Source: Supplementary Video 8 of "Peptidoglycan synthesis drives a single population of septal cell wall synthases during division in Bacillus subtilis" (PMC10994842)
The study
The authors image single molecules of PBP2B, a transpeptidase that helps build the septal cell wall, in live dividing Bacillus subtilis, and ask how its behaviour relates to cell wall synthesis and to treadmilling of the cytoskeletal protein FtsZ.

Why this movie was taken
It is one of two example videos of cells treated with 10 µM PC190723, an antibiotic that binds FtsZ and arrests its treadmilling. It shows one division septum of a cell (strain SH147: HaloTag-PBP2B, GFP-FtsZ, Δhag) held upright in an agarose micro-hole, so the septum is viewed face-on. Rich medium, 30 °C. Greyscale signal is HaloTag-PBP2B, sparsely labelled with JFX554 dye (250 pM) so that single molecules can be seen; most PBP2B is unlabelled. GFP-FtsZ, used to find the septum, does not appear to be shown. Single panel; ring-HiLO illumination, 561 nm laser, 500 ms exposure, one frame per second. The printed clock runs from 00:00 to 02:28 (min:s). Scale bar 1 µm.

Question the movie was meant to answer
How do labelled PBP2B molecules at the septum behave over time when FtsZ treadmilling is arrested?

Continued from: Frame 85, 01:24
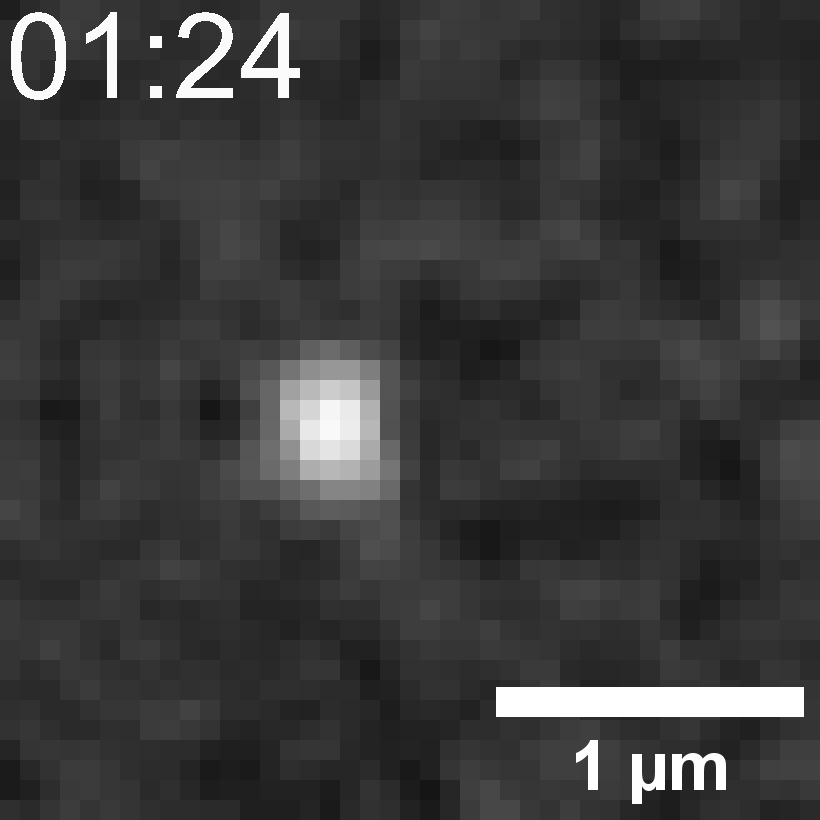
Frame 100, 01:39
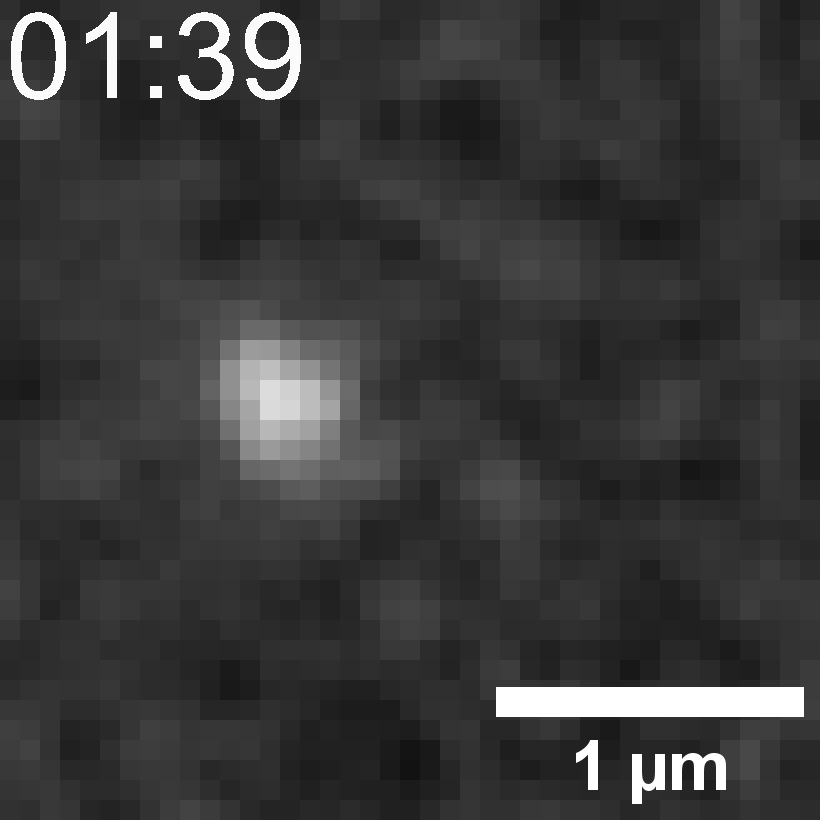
The surviving PBP2B slows to a second pause, then abruptly leaves the arc it had been following, probably losing its tight hold or being moved with the cell. It creeps about 50 nm to 01:28 and then holds still to 01:34, compact and bright, so it is probably still engaged while FtsZ treadmilling is arrested. This supports stop-and-go motion and shows that the late spurt before 01:24 did not continue.

At 01:35, within a single second, the molecule shifts by about 0.2 µm and becomes dim and broad. It tightens by 01:37, then moves again, ending at 01:39 about 160 nm from its 01:34 position and roughly 0.15 µm outside its earlier arc. Its total signal hardly falls, so the dimming is blur from movement or defocus and not loss of a dye. A 0.2 µm step in one second is about ten times the pace of its slow runs and does not look like strand insertion. It fits brief release: free PBP2B in *B. subtilis* diffuses at about 0.04 µm² per second (PMC7840769), enough for such a step. Tilt or a sudden shift of the cell could look the same. Whether the enzyme has re-engaged depends on whether it now stays put or resumes steady travel.

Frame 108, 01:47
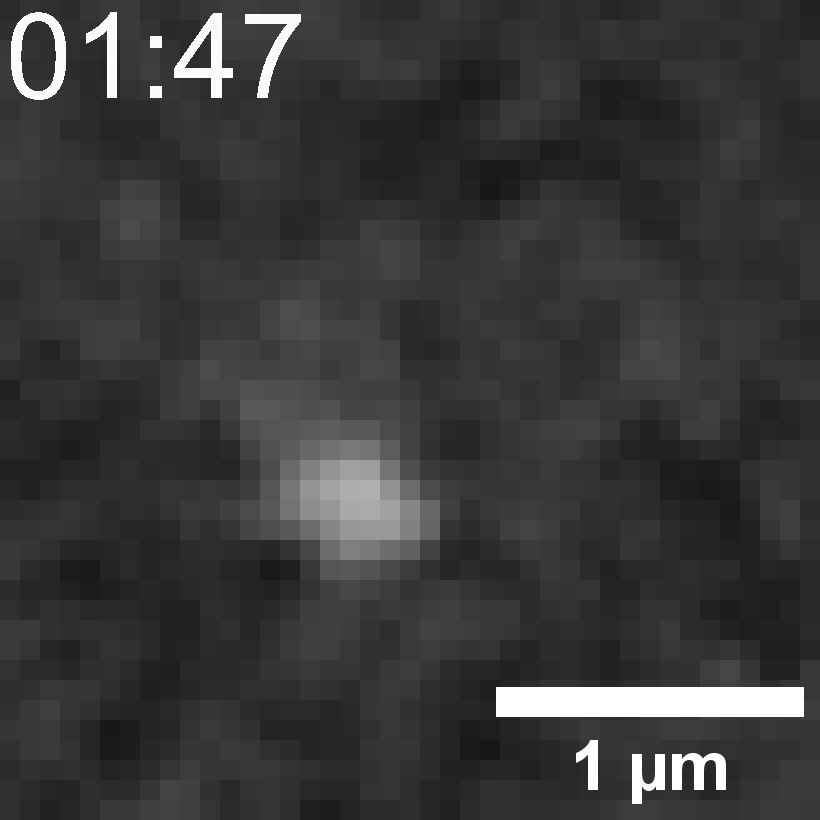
The surviving PBP2B probably lingers near one septal site, then breaks away, most likely by release and diffusion in the membrane. From 01:39 to 01:44 it wanders over roughly 100 nm, back and forth with no net run, and its outline keeps changing. It is therefore confined, but held less steadily than in the earlier pauses, so firm re-engagement after 01:36 is doubtful.

By 01:46 the molecule elongates and has shifted about 130 nm; by 01:47 it lies another 300 nm away, dimmer, with a faint tail toward its former site. That last step is more than ten times faster than its slow runs, and with treadmilling arrested FtsZ is an unlikely carrier. It is about what free PBP2B, diffusing at roughly 0.04 µm² per second (PMC7840769), would cover in a second, and the tail fits movement during the exposure.

A sudden shift or tilt of the cell remains possible without a second reference. Bleaching of this molecule just as another arrived is less likely. The earlier slow runs still fit synthesis; this jump does not.

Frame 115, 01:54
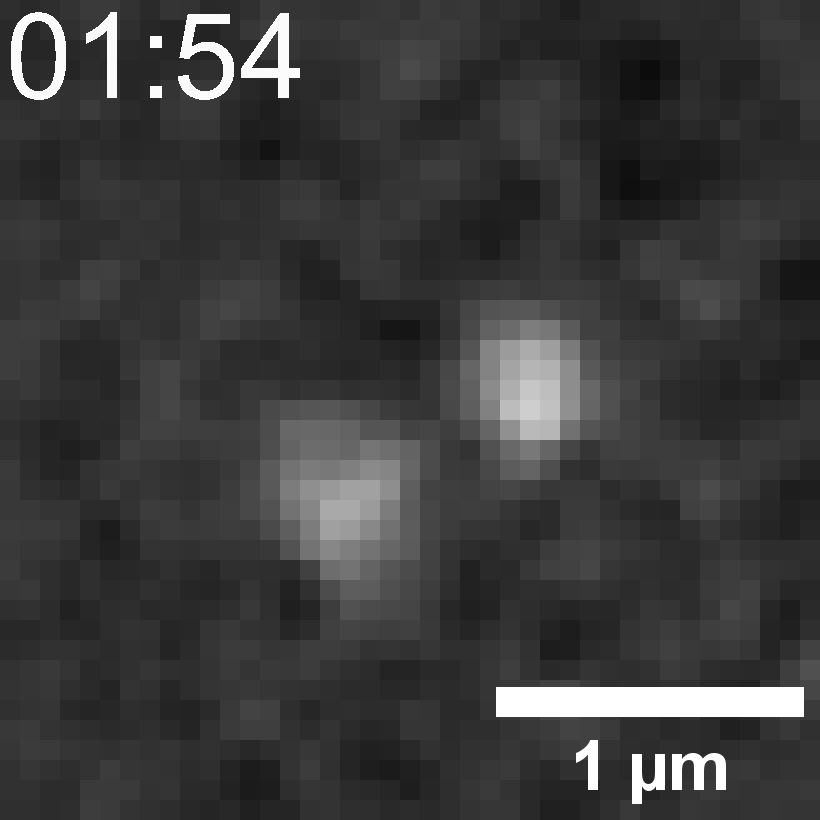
At least one PBP2B now appears to be diffusing in the membrane, which supports the release proposed at 01:47. The compact signal vanishes by 01:48, leaving only weak, shifting haze. A broad patch then forms at 01:50 about 0.5 µm from the former site and brightens and tightens in place at 01:51; by 01:52 the signal is an elongated streak about 0.4 µm away, near the 01:47 position. Steps of this size in one second, and such smearing within an exposure, suit a freely diffusing membrane enzyme that slows now and then. Bleaching plus unrelated mobile molecules, or defocus, could look similar.

The streak brightens and shortens by 01:53 but still shifts more than 100 nm by 01:54, broad and lopsided. This is probably loose confinement rather than secure engagement. It may be the released enzyme or a different one.

At 01:54 a second, brighter PBP2B appears abruptly about 0.7 µm away. With both present in one exposure, two molecules are likely. Capture from the diffusing pool or dye reactivation could explain it. Neither has yet shown directed travel, so this exchange says nothing about what drives movement.

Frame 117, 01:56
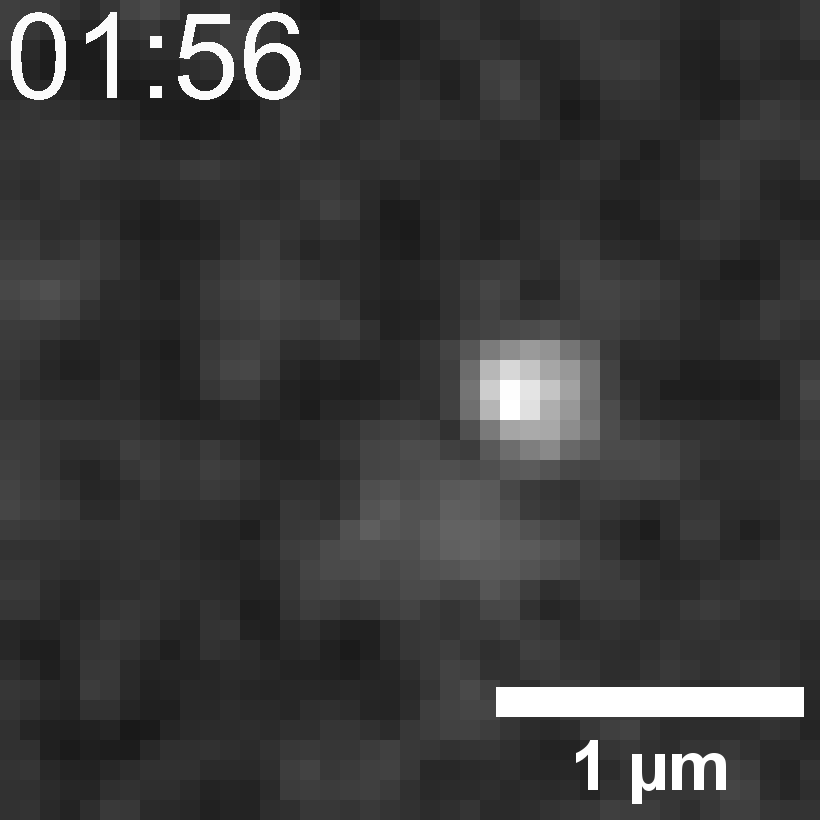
The two labelled PBP2B molecules now part ways: one settles at the septum while the other probably lets go and diffuses in the membrane. The dimmer molecule tightens at 01:55, shifting only about 70 nm, but by 01:56 its compact signal has gone. In its place is a faint haze nearly 0.9 µm across, reaching past its former site toward the area below its neighbour. An enzyme exploring the membrane during the 500 ms exposure would smear like this, supporting the loose hold suggested at 01:54; bleaching plus an unrelated mobile PBP2B remains possible.

The newcomer brightens at 01:55 and stays compact within about 50 nm, so it is probably bound in a septal complex. Its dimmer start could mean that it was captured, or its dye switched on, partway through the 01:54 exposure. Its steadiness argues against defocus as the cause of the other's loss. Two seconds are too few to tell a stalled enzyme from one moving slowly with wall synthesis.

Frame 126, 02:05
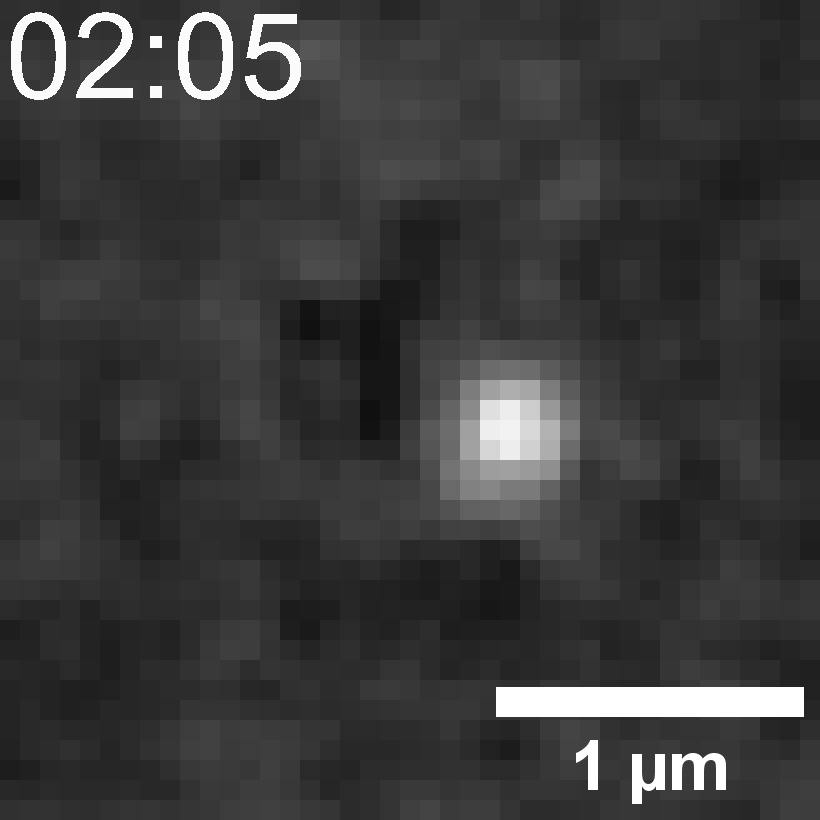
The newly bound PBP2B remains engaged at the septum and probably begins slow travel while FtsZ treadmilling is arrested. It ends about 140 to 150 nm from its 01:56 position, averaging roughly 16 nm per second, within the wall-synthesis-linked range. Progress is uneven: it moves only about 50 nm by 02:00, advances by about 100 nm by 02:02, then stays within jitter. An enzyme inserting strands in bouts could do this, but a small shift of the cell or one slip to a nearby site also fits, and there is no second bound molecule for reference.

At 01:58 a bent streak reaches about 0.4 to 0.5 µm from this enzyme, where the haze lay at 01:56. It is probably the released PBP2B or another mobile one, briefly slowed beside the septal complex. By 01:59 only haze is left, so it was not captured stably. The bound enzyme's persistence shows that slow and diffusing PBP2B coexist here.

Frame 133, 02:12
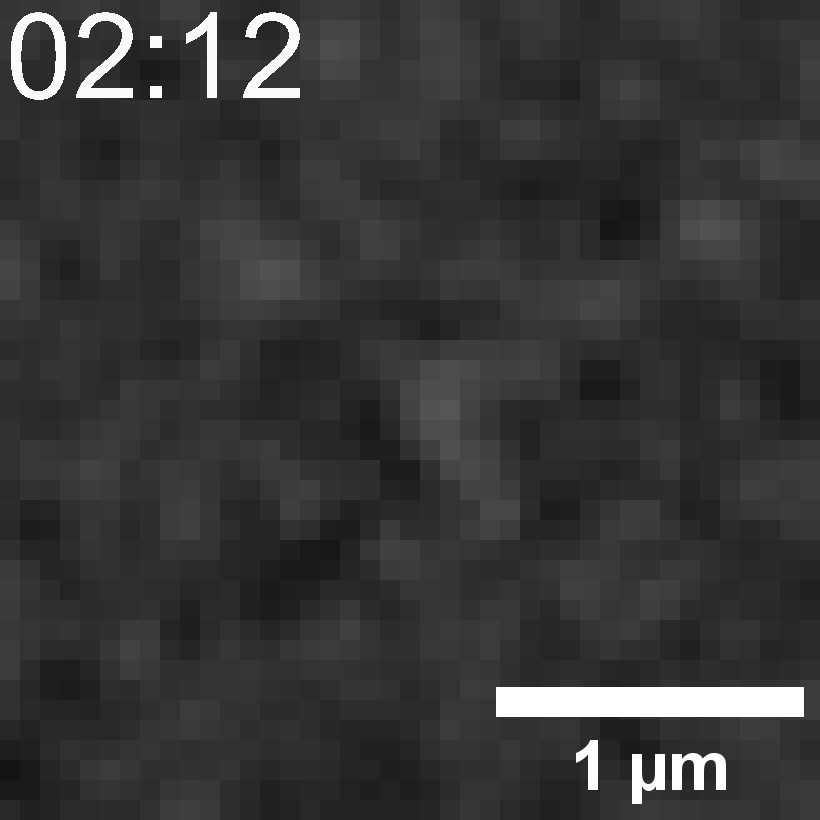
The recently bound PBP2B keeps moving along the septum with FtsZ treadmilling arrested, then is abruptly lost from view. From 02:05 to 02:11 it advances by about 120 to 150 nm in small steps without a clear reversal, roughly 20 to 25 nm per second. Its gradual pace makes the single slip considered at 02:05 less likely to explain all of its travel. Its path since 01:56 runs within about 0.1 µm of the arc the first survivor took early in the movie, in the same sense, as expected of two enzymes using the same stretch of one septal edge. This fits an enzyme carried by strand insertion. The speed itself is not decisive, because FtsZ in untreated mature *B. subtilis* rings treadmills at a similar 19 to 34 nm per second (PMC8079713); the case against FtsZ rests on its arrest. Drift cannot be excluded without a second reference.

The molecule dims by 02:10 to 02:11 while still compact, then vanishes by 02:12. A faint streak about 0.5 µm long crosses its last site; it could be the released enzyme diffusing during the exposure, but it barely exceeds background. Dye bleaching is at least as likely, perhaps after slight defocus. Its 17 or so seconds of visible binding, from 01:54, are therefore only a minimum engagement time.

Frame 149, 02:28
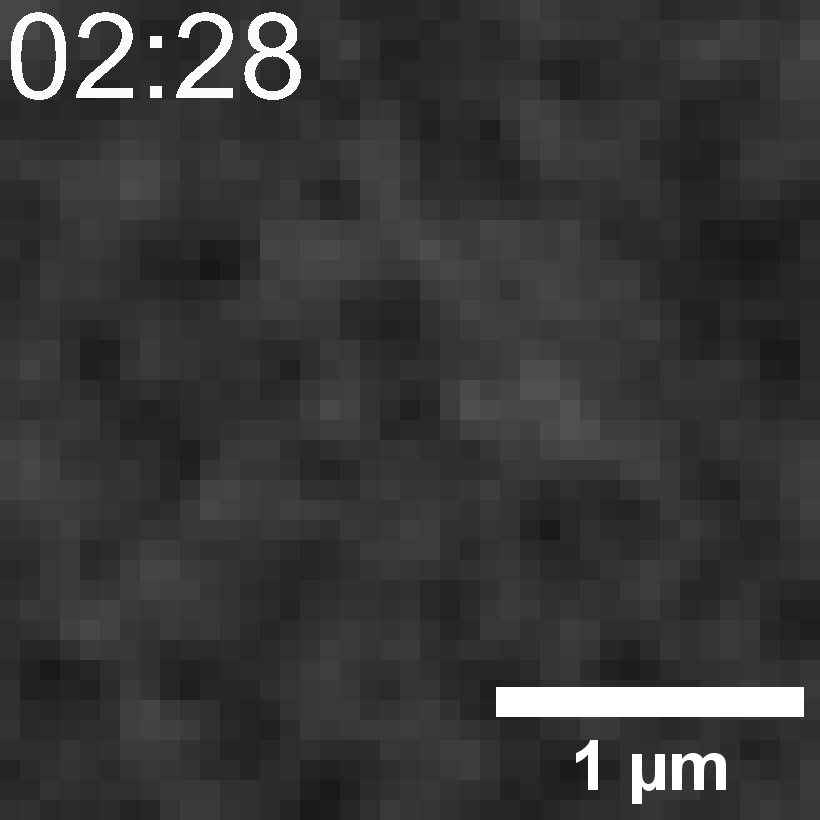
No labelled PBP2B is detectably bound at the septum through the last 16 seconds, so the molecule lost by 02:12 did not return. This makes a short blink less likely, but bleaching and release still cannot be told apart. Faint patches, such as those at 02:23, change place and shape without forming a track. Averaged over these seconds, however, the weak signal outlines a ring about 0.9 µm across with a dark centre, as expected if mobile PBP2B, blurred by the exposure, roams the membrane around a septum that is still open; envelope autofluorescence could contribute. The 02:12 streak is hardly stronger than such patches, so it is weak evidence for release.

The empty view does not mean that synthesis has stopped: unlabelled PBP2B probably still occupies this septum, unseen.

Over the whole movie, bound PBP2B alternated pauses with slow advances of roughly 10 to 25 nm per second while FtsZ treadmilling was arrested, and the longest track curved round an arc like a septal edge. This favours wall synthesis as the driver, but one cell with few molecules, no synthesis inhibitor and possible cell movement cannot prove it.

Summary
PBP2B is a membrane-anchored transpeptidase that crosslinks new peptidoglycan at the edge of the closing septum, probably with the glycan polymerase FtsW. In earlier work PC190723 arrested FtsZ treadmilling in *B. subtilis* within seconds (PMC8079713); this movie does not show FtsZ, so arrest here is assumed.

Two PBP2B molecules were bound from 00:00. By 00:29 both had shifted about 0.2 µm in nearly the same direction, so net motion to that point could be cell drift. From 00:30 to 00:47 they moved unequally, one turning back, and the line joining them turned by about 25°. One was lost at 00:50. The other alternated pauses with advances of roughly 10 to 19 nm per second until 01:34. Its path from 00:00 to 01:34 follows an arc of about 0.33 µm radius through roughly 150°, to within some 10 to 15 nm. At 01:35 it jumped 0.2 µm off that arc, wandered, jumped again at 01:46 to 01:47 and lost its compact signal by 01:48. Mobile signal followed, with one short-lived stop. A new molecule bound from 01:54, advanced at roughly 16 to 25 nm per second, and was lost by 02:12. None was detectably bound afterwards, but the averaged weak signal outlined a ring about 0.9 µm across.

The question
With treadmilling presumably arrested, labelled PBP2B molecules stayed at the septum for tens of seconds, paused, and moved slowly along the ring; some probably also diffused. The best evidence for movement is 00:30 to 00:47, when two molecules gave a reference, and the survivor's curved path: between 00:29 and 01:14 its heading turned by roughly 85°, which steady drift cannot do. Sister movies from the same study support this. In a second PC190723 cell one molecule also followed an arc, at about 10 nm per second. In an untreated cell one molecule circled and reversed at a similar speed while another barely moved. In one cell given penicillin G and one given fosfomycin, bound molecules stayed within about 80 nm for up to 90 to 110 seconds. Motion therefore persisted without treadmilling but not when wall synthesis was blocked, so wall synthesis is the favoured driver. With one cell per condition compared here, this is not proof, and untracked cell movement could still affect the speeds. In *S. aureus*, septal synthases likewise move independently of treadmilling and slow when synthesis is inhibited (PMC10994846).

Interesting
1. PBP2B moved in bouts, with pauses at 00:56 to 01:05 and 01:28 to 01:34. Synthesis complexes may wait for lipid II or start new strands. Confidence is moderate for pausing and low for cause. Test: many tracks with fixed reference beads while varying lipid II supply; pauses should lengthen when it is scarce.

2. The first survivor left its arc at 01:35 and wandered about 0.1 µm outside it before jumping at 01:47, with little loss of total signal. PBP2B might slip from the leading edge into the septal membrane before full release. Confidence is low, because tilt or a shift of the cell could mimic this. Test: faster imaging with a second septal marker, asking whether such loosening commonly precedes loss.

3. The 01:54 newcomer appeared within about 100 nm of a site occupied at 00:00 and then followed nearly the same arc in the same sense. PBP2B might be captured repeatedly at favoured sites, perhaps near stabilised FtsZ filaments, or follow a shared track in the wall. Confidence is very low: one coincidence on a small ring. Test: map many arrivals and headings against GFP-FtsZ and compare with random placement along the ring.

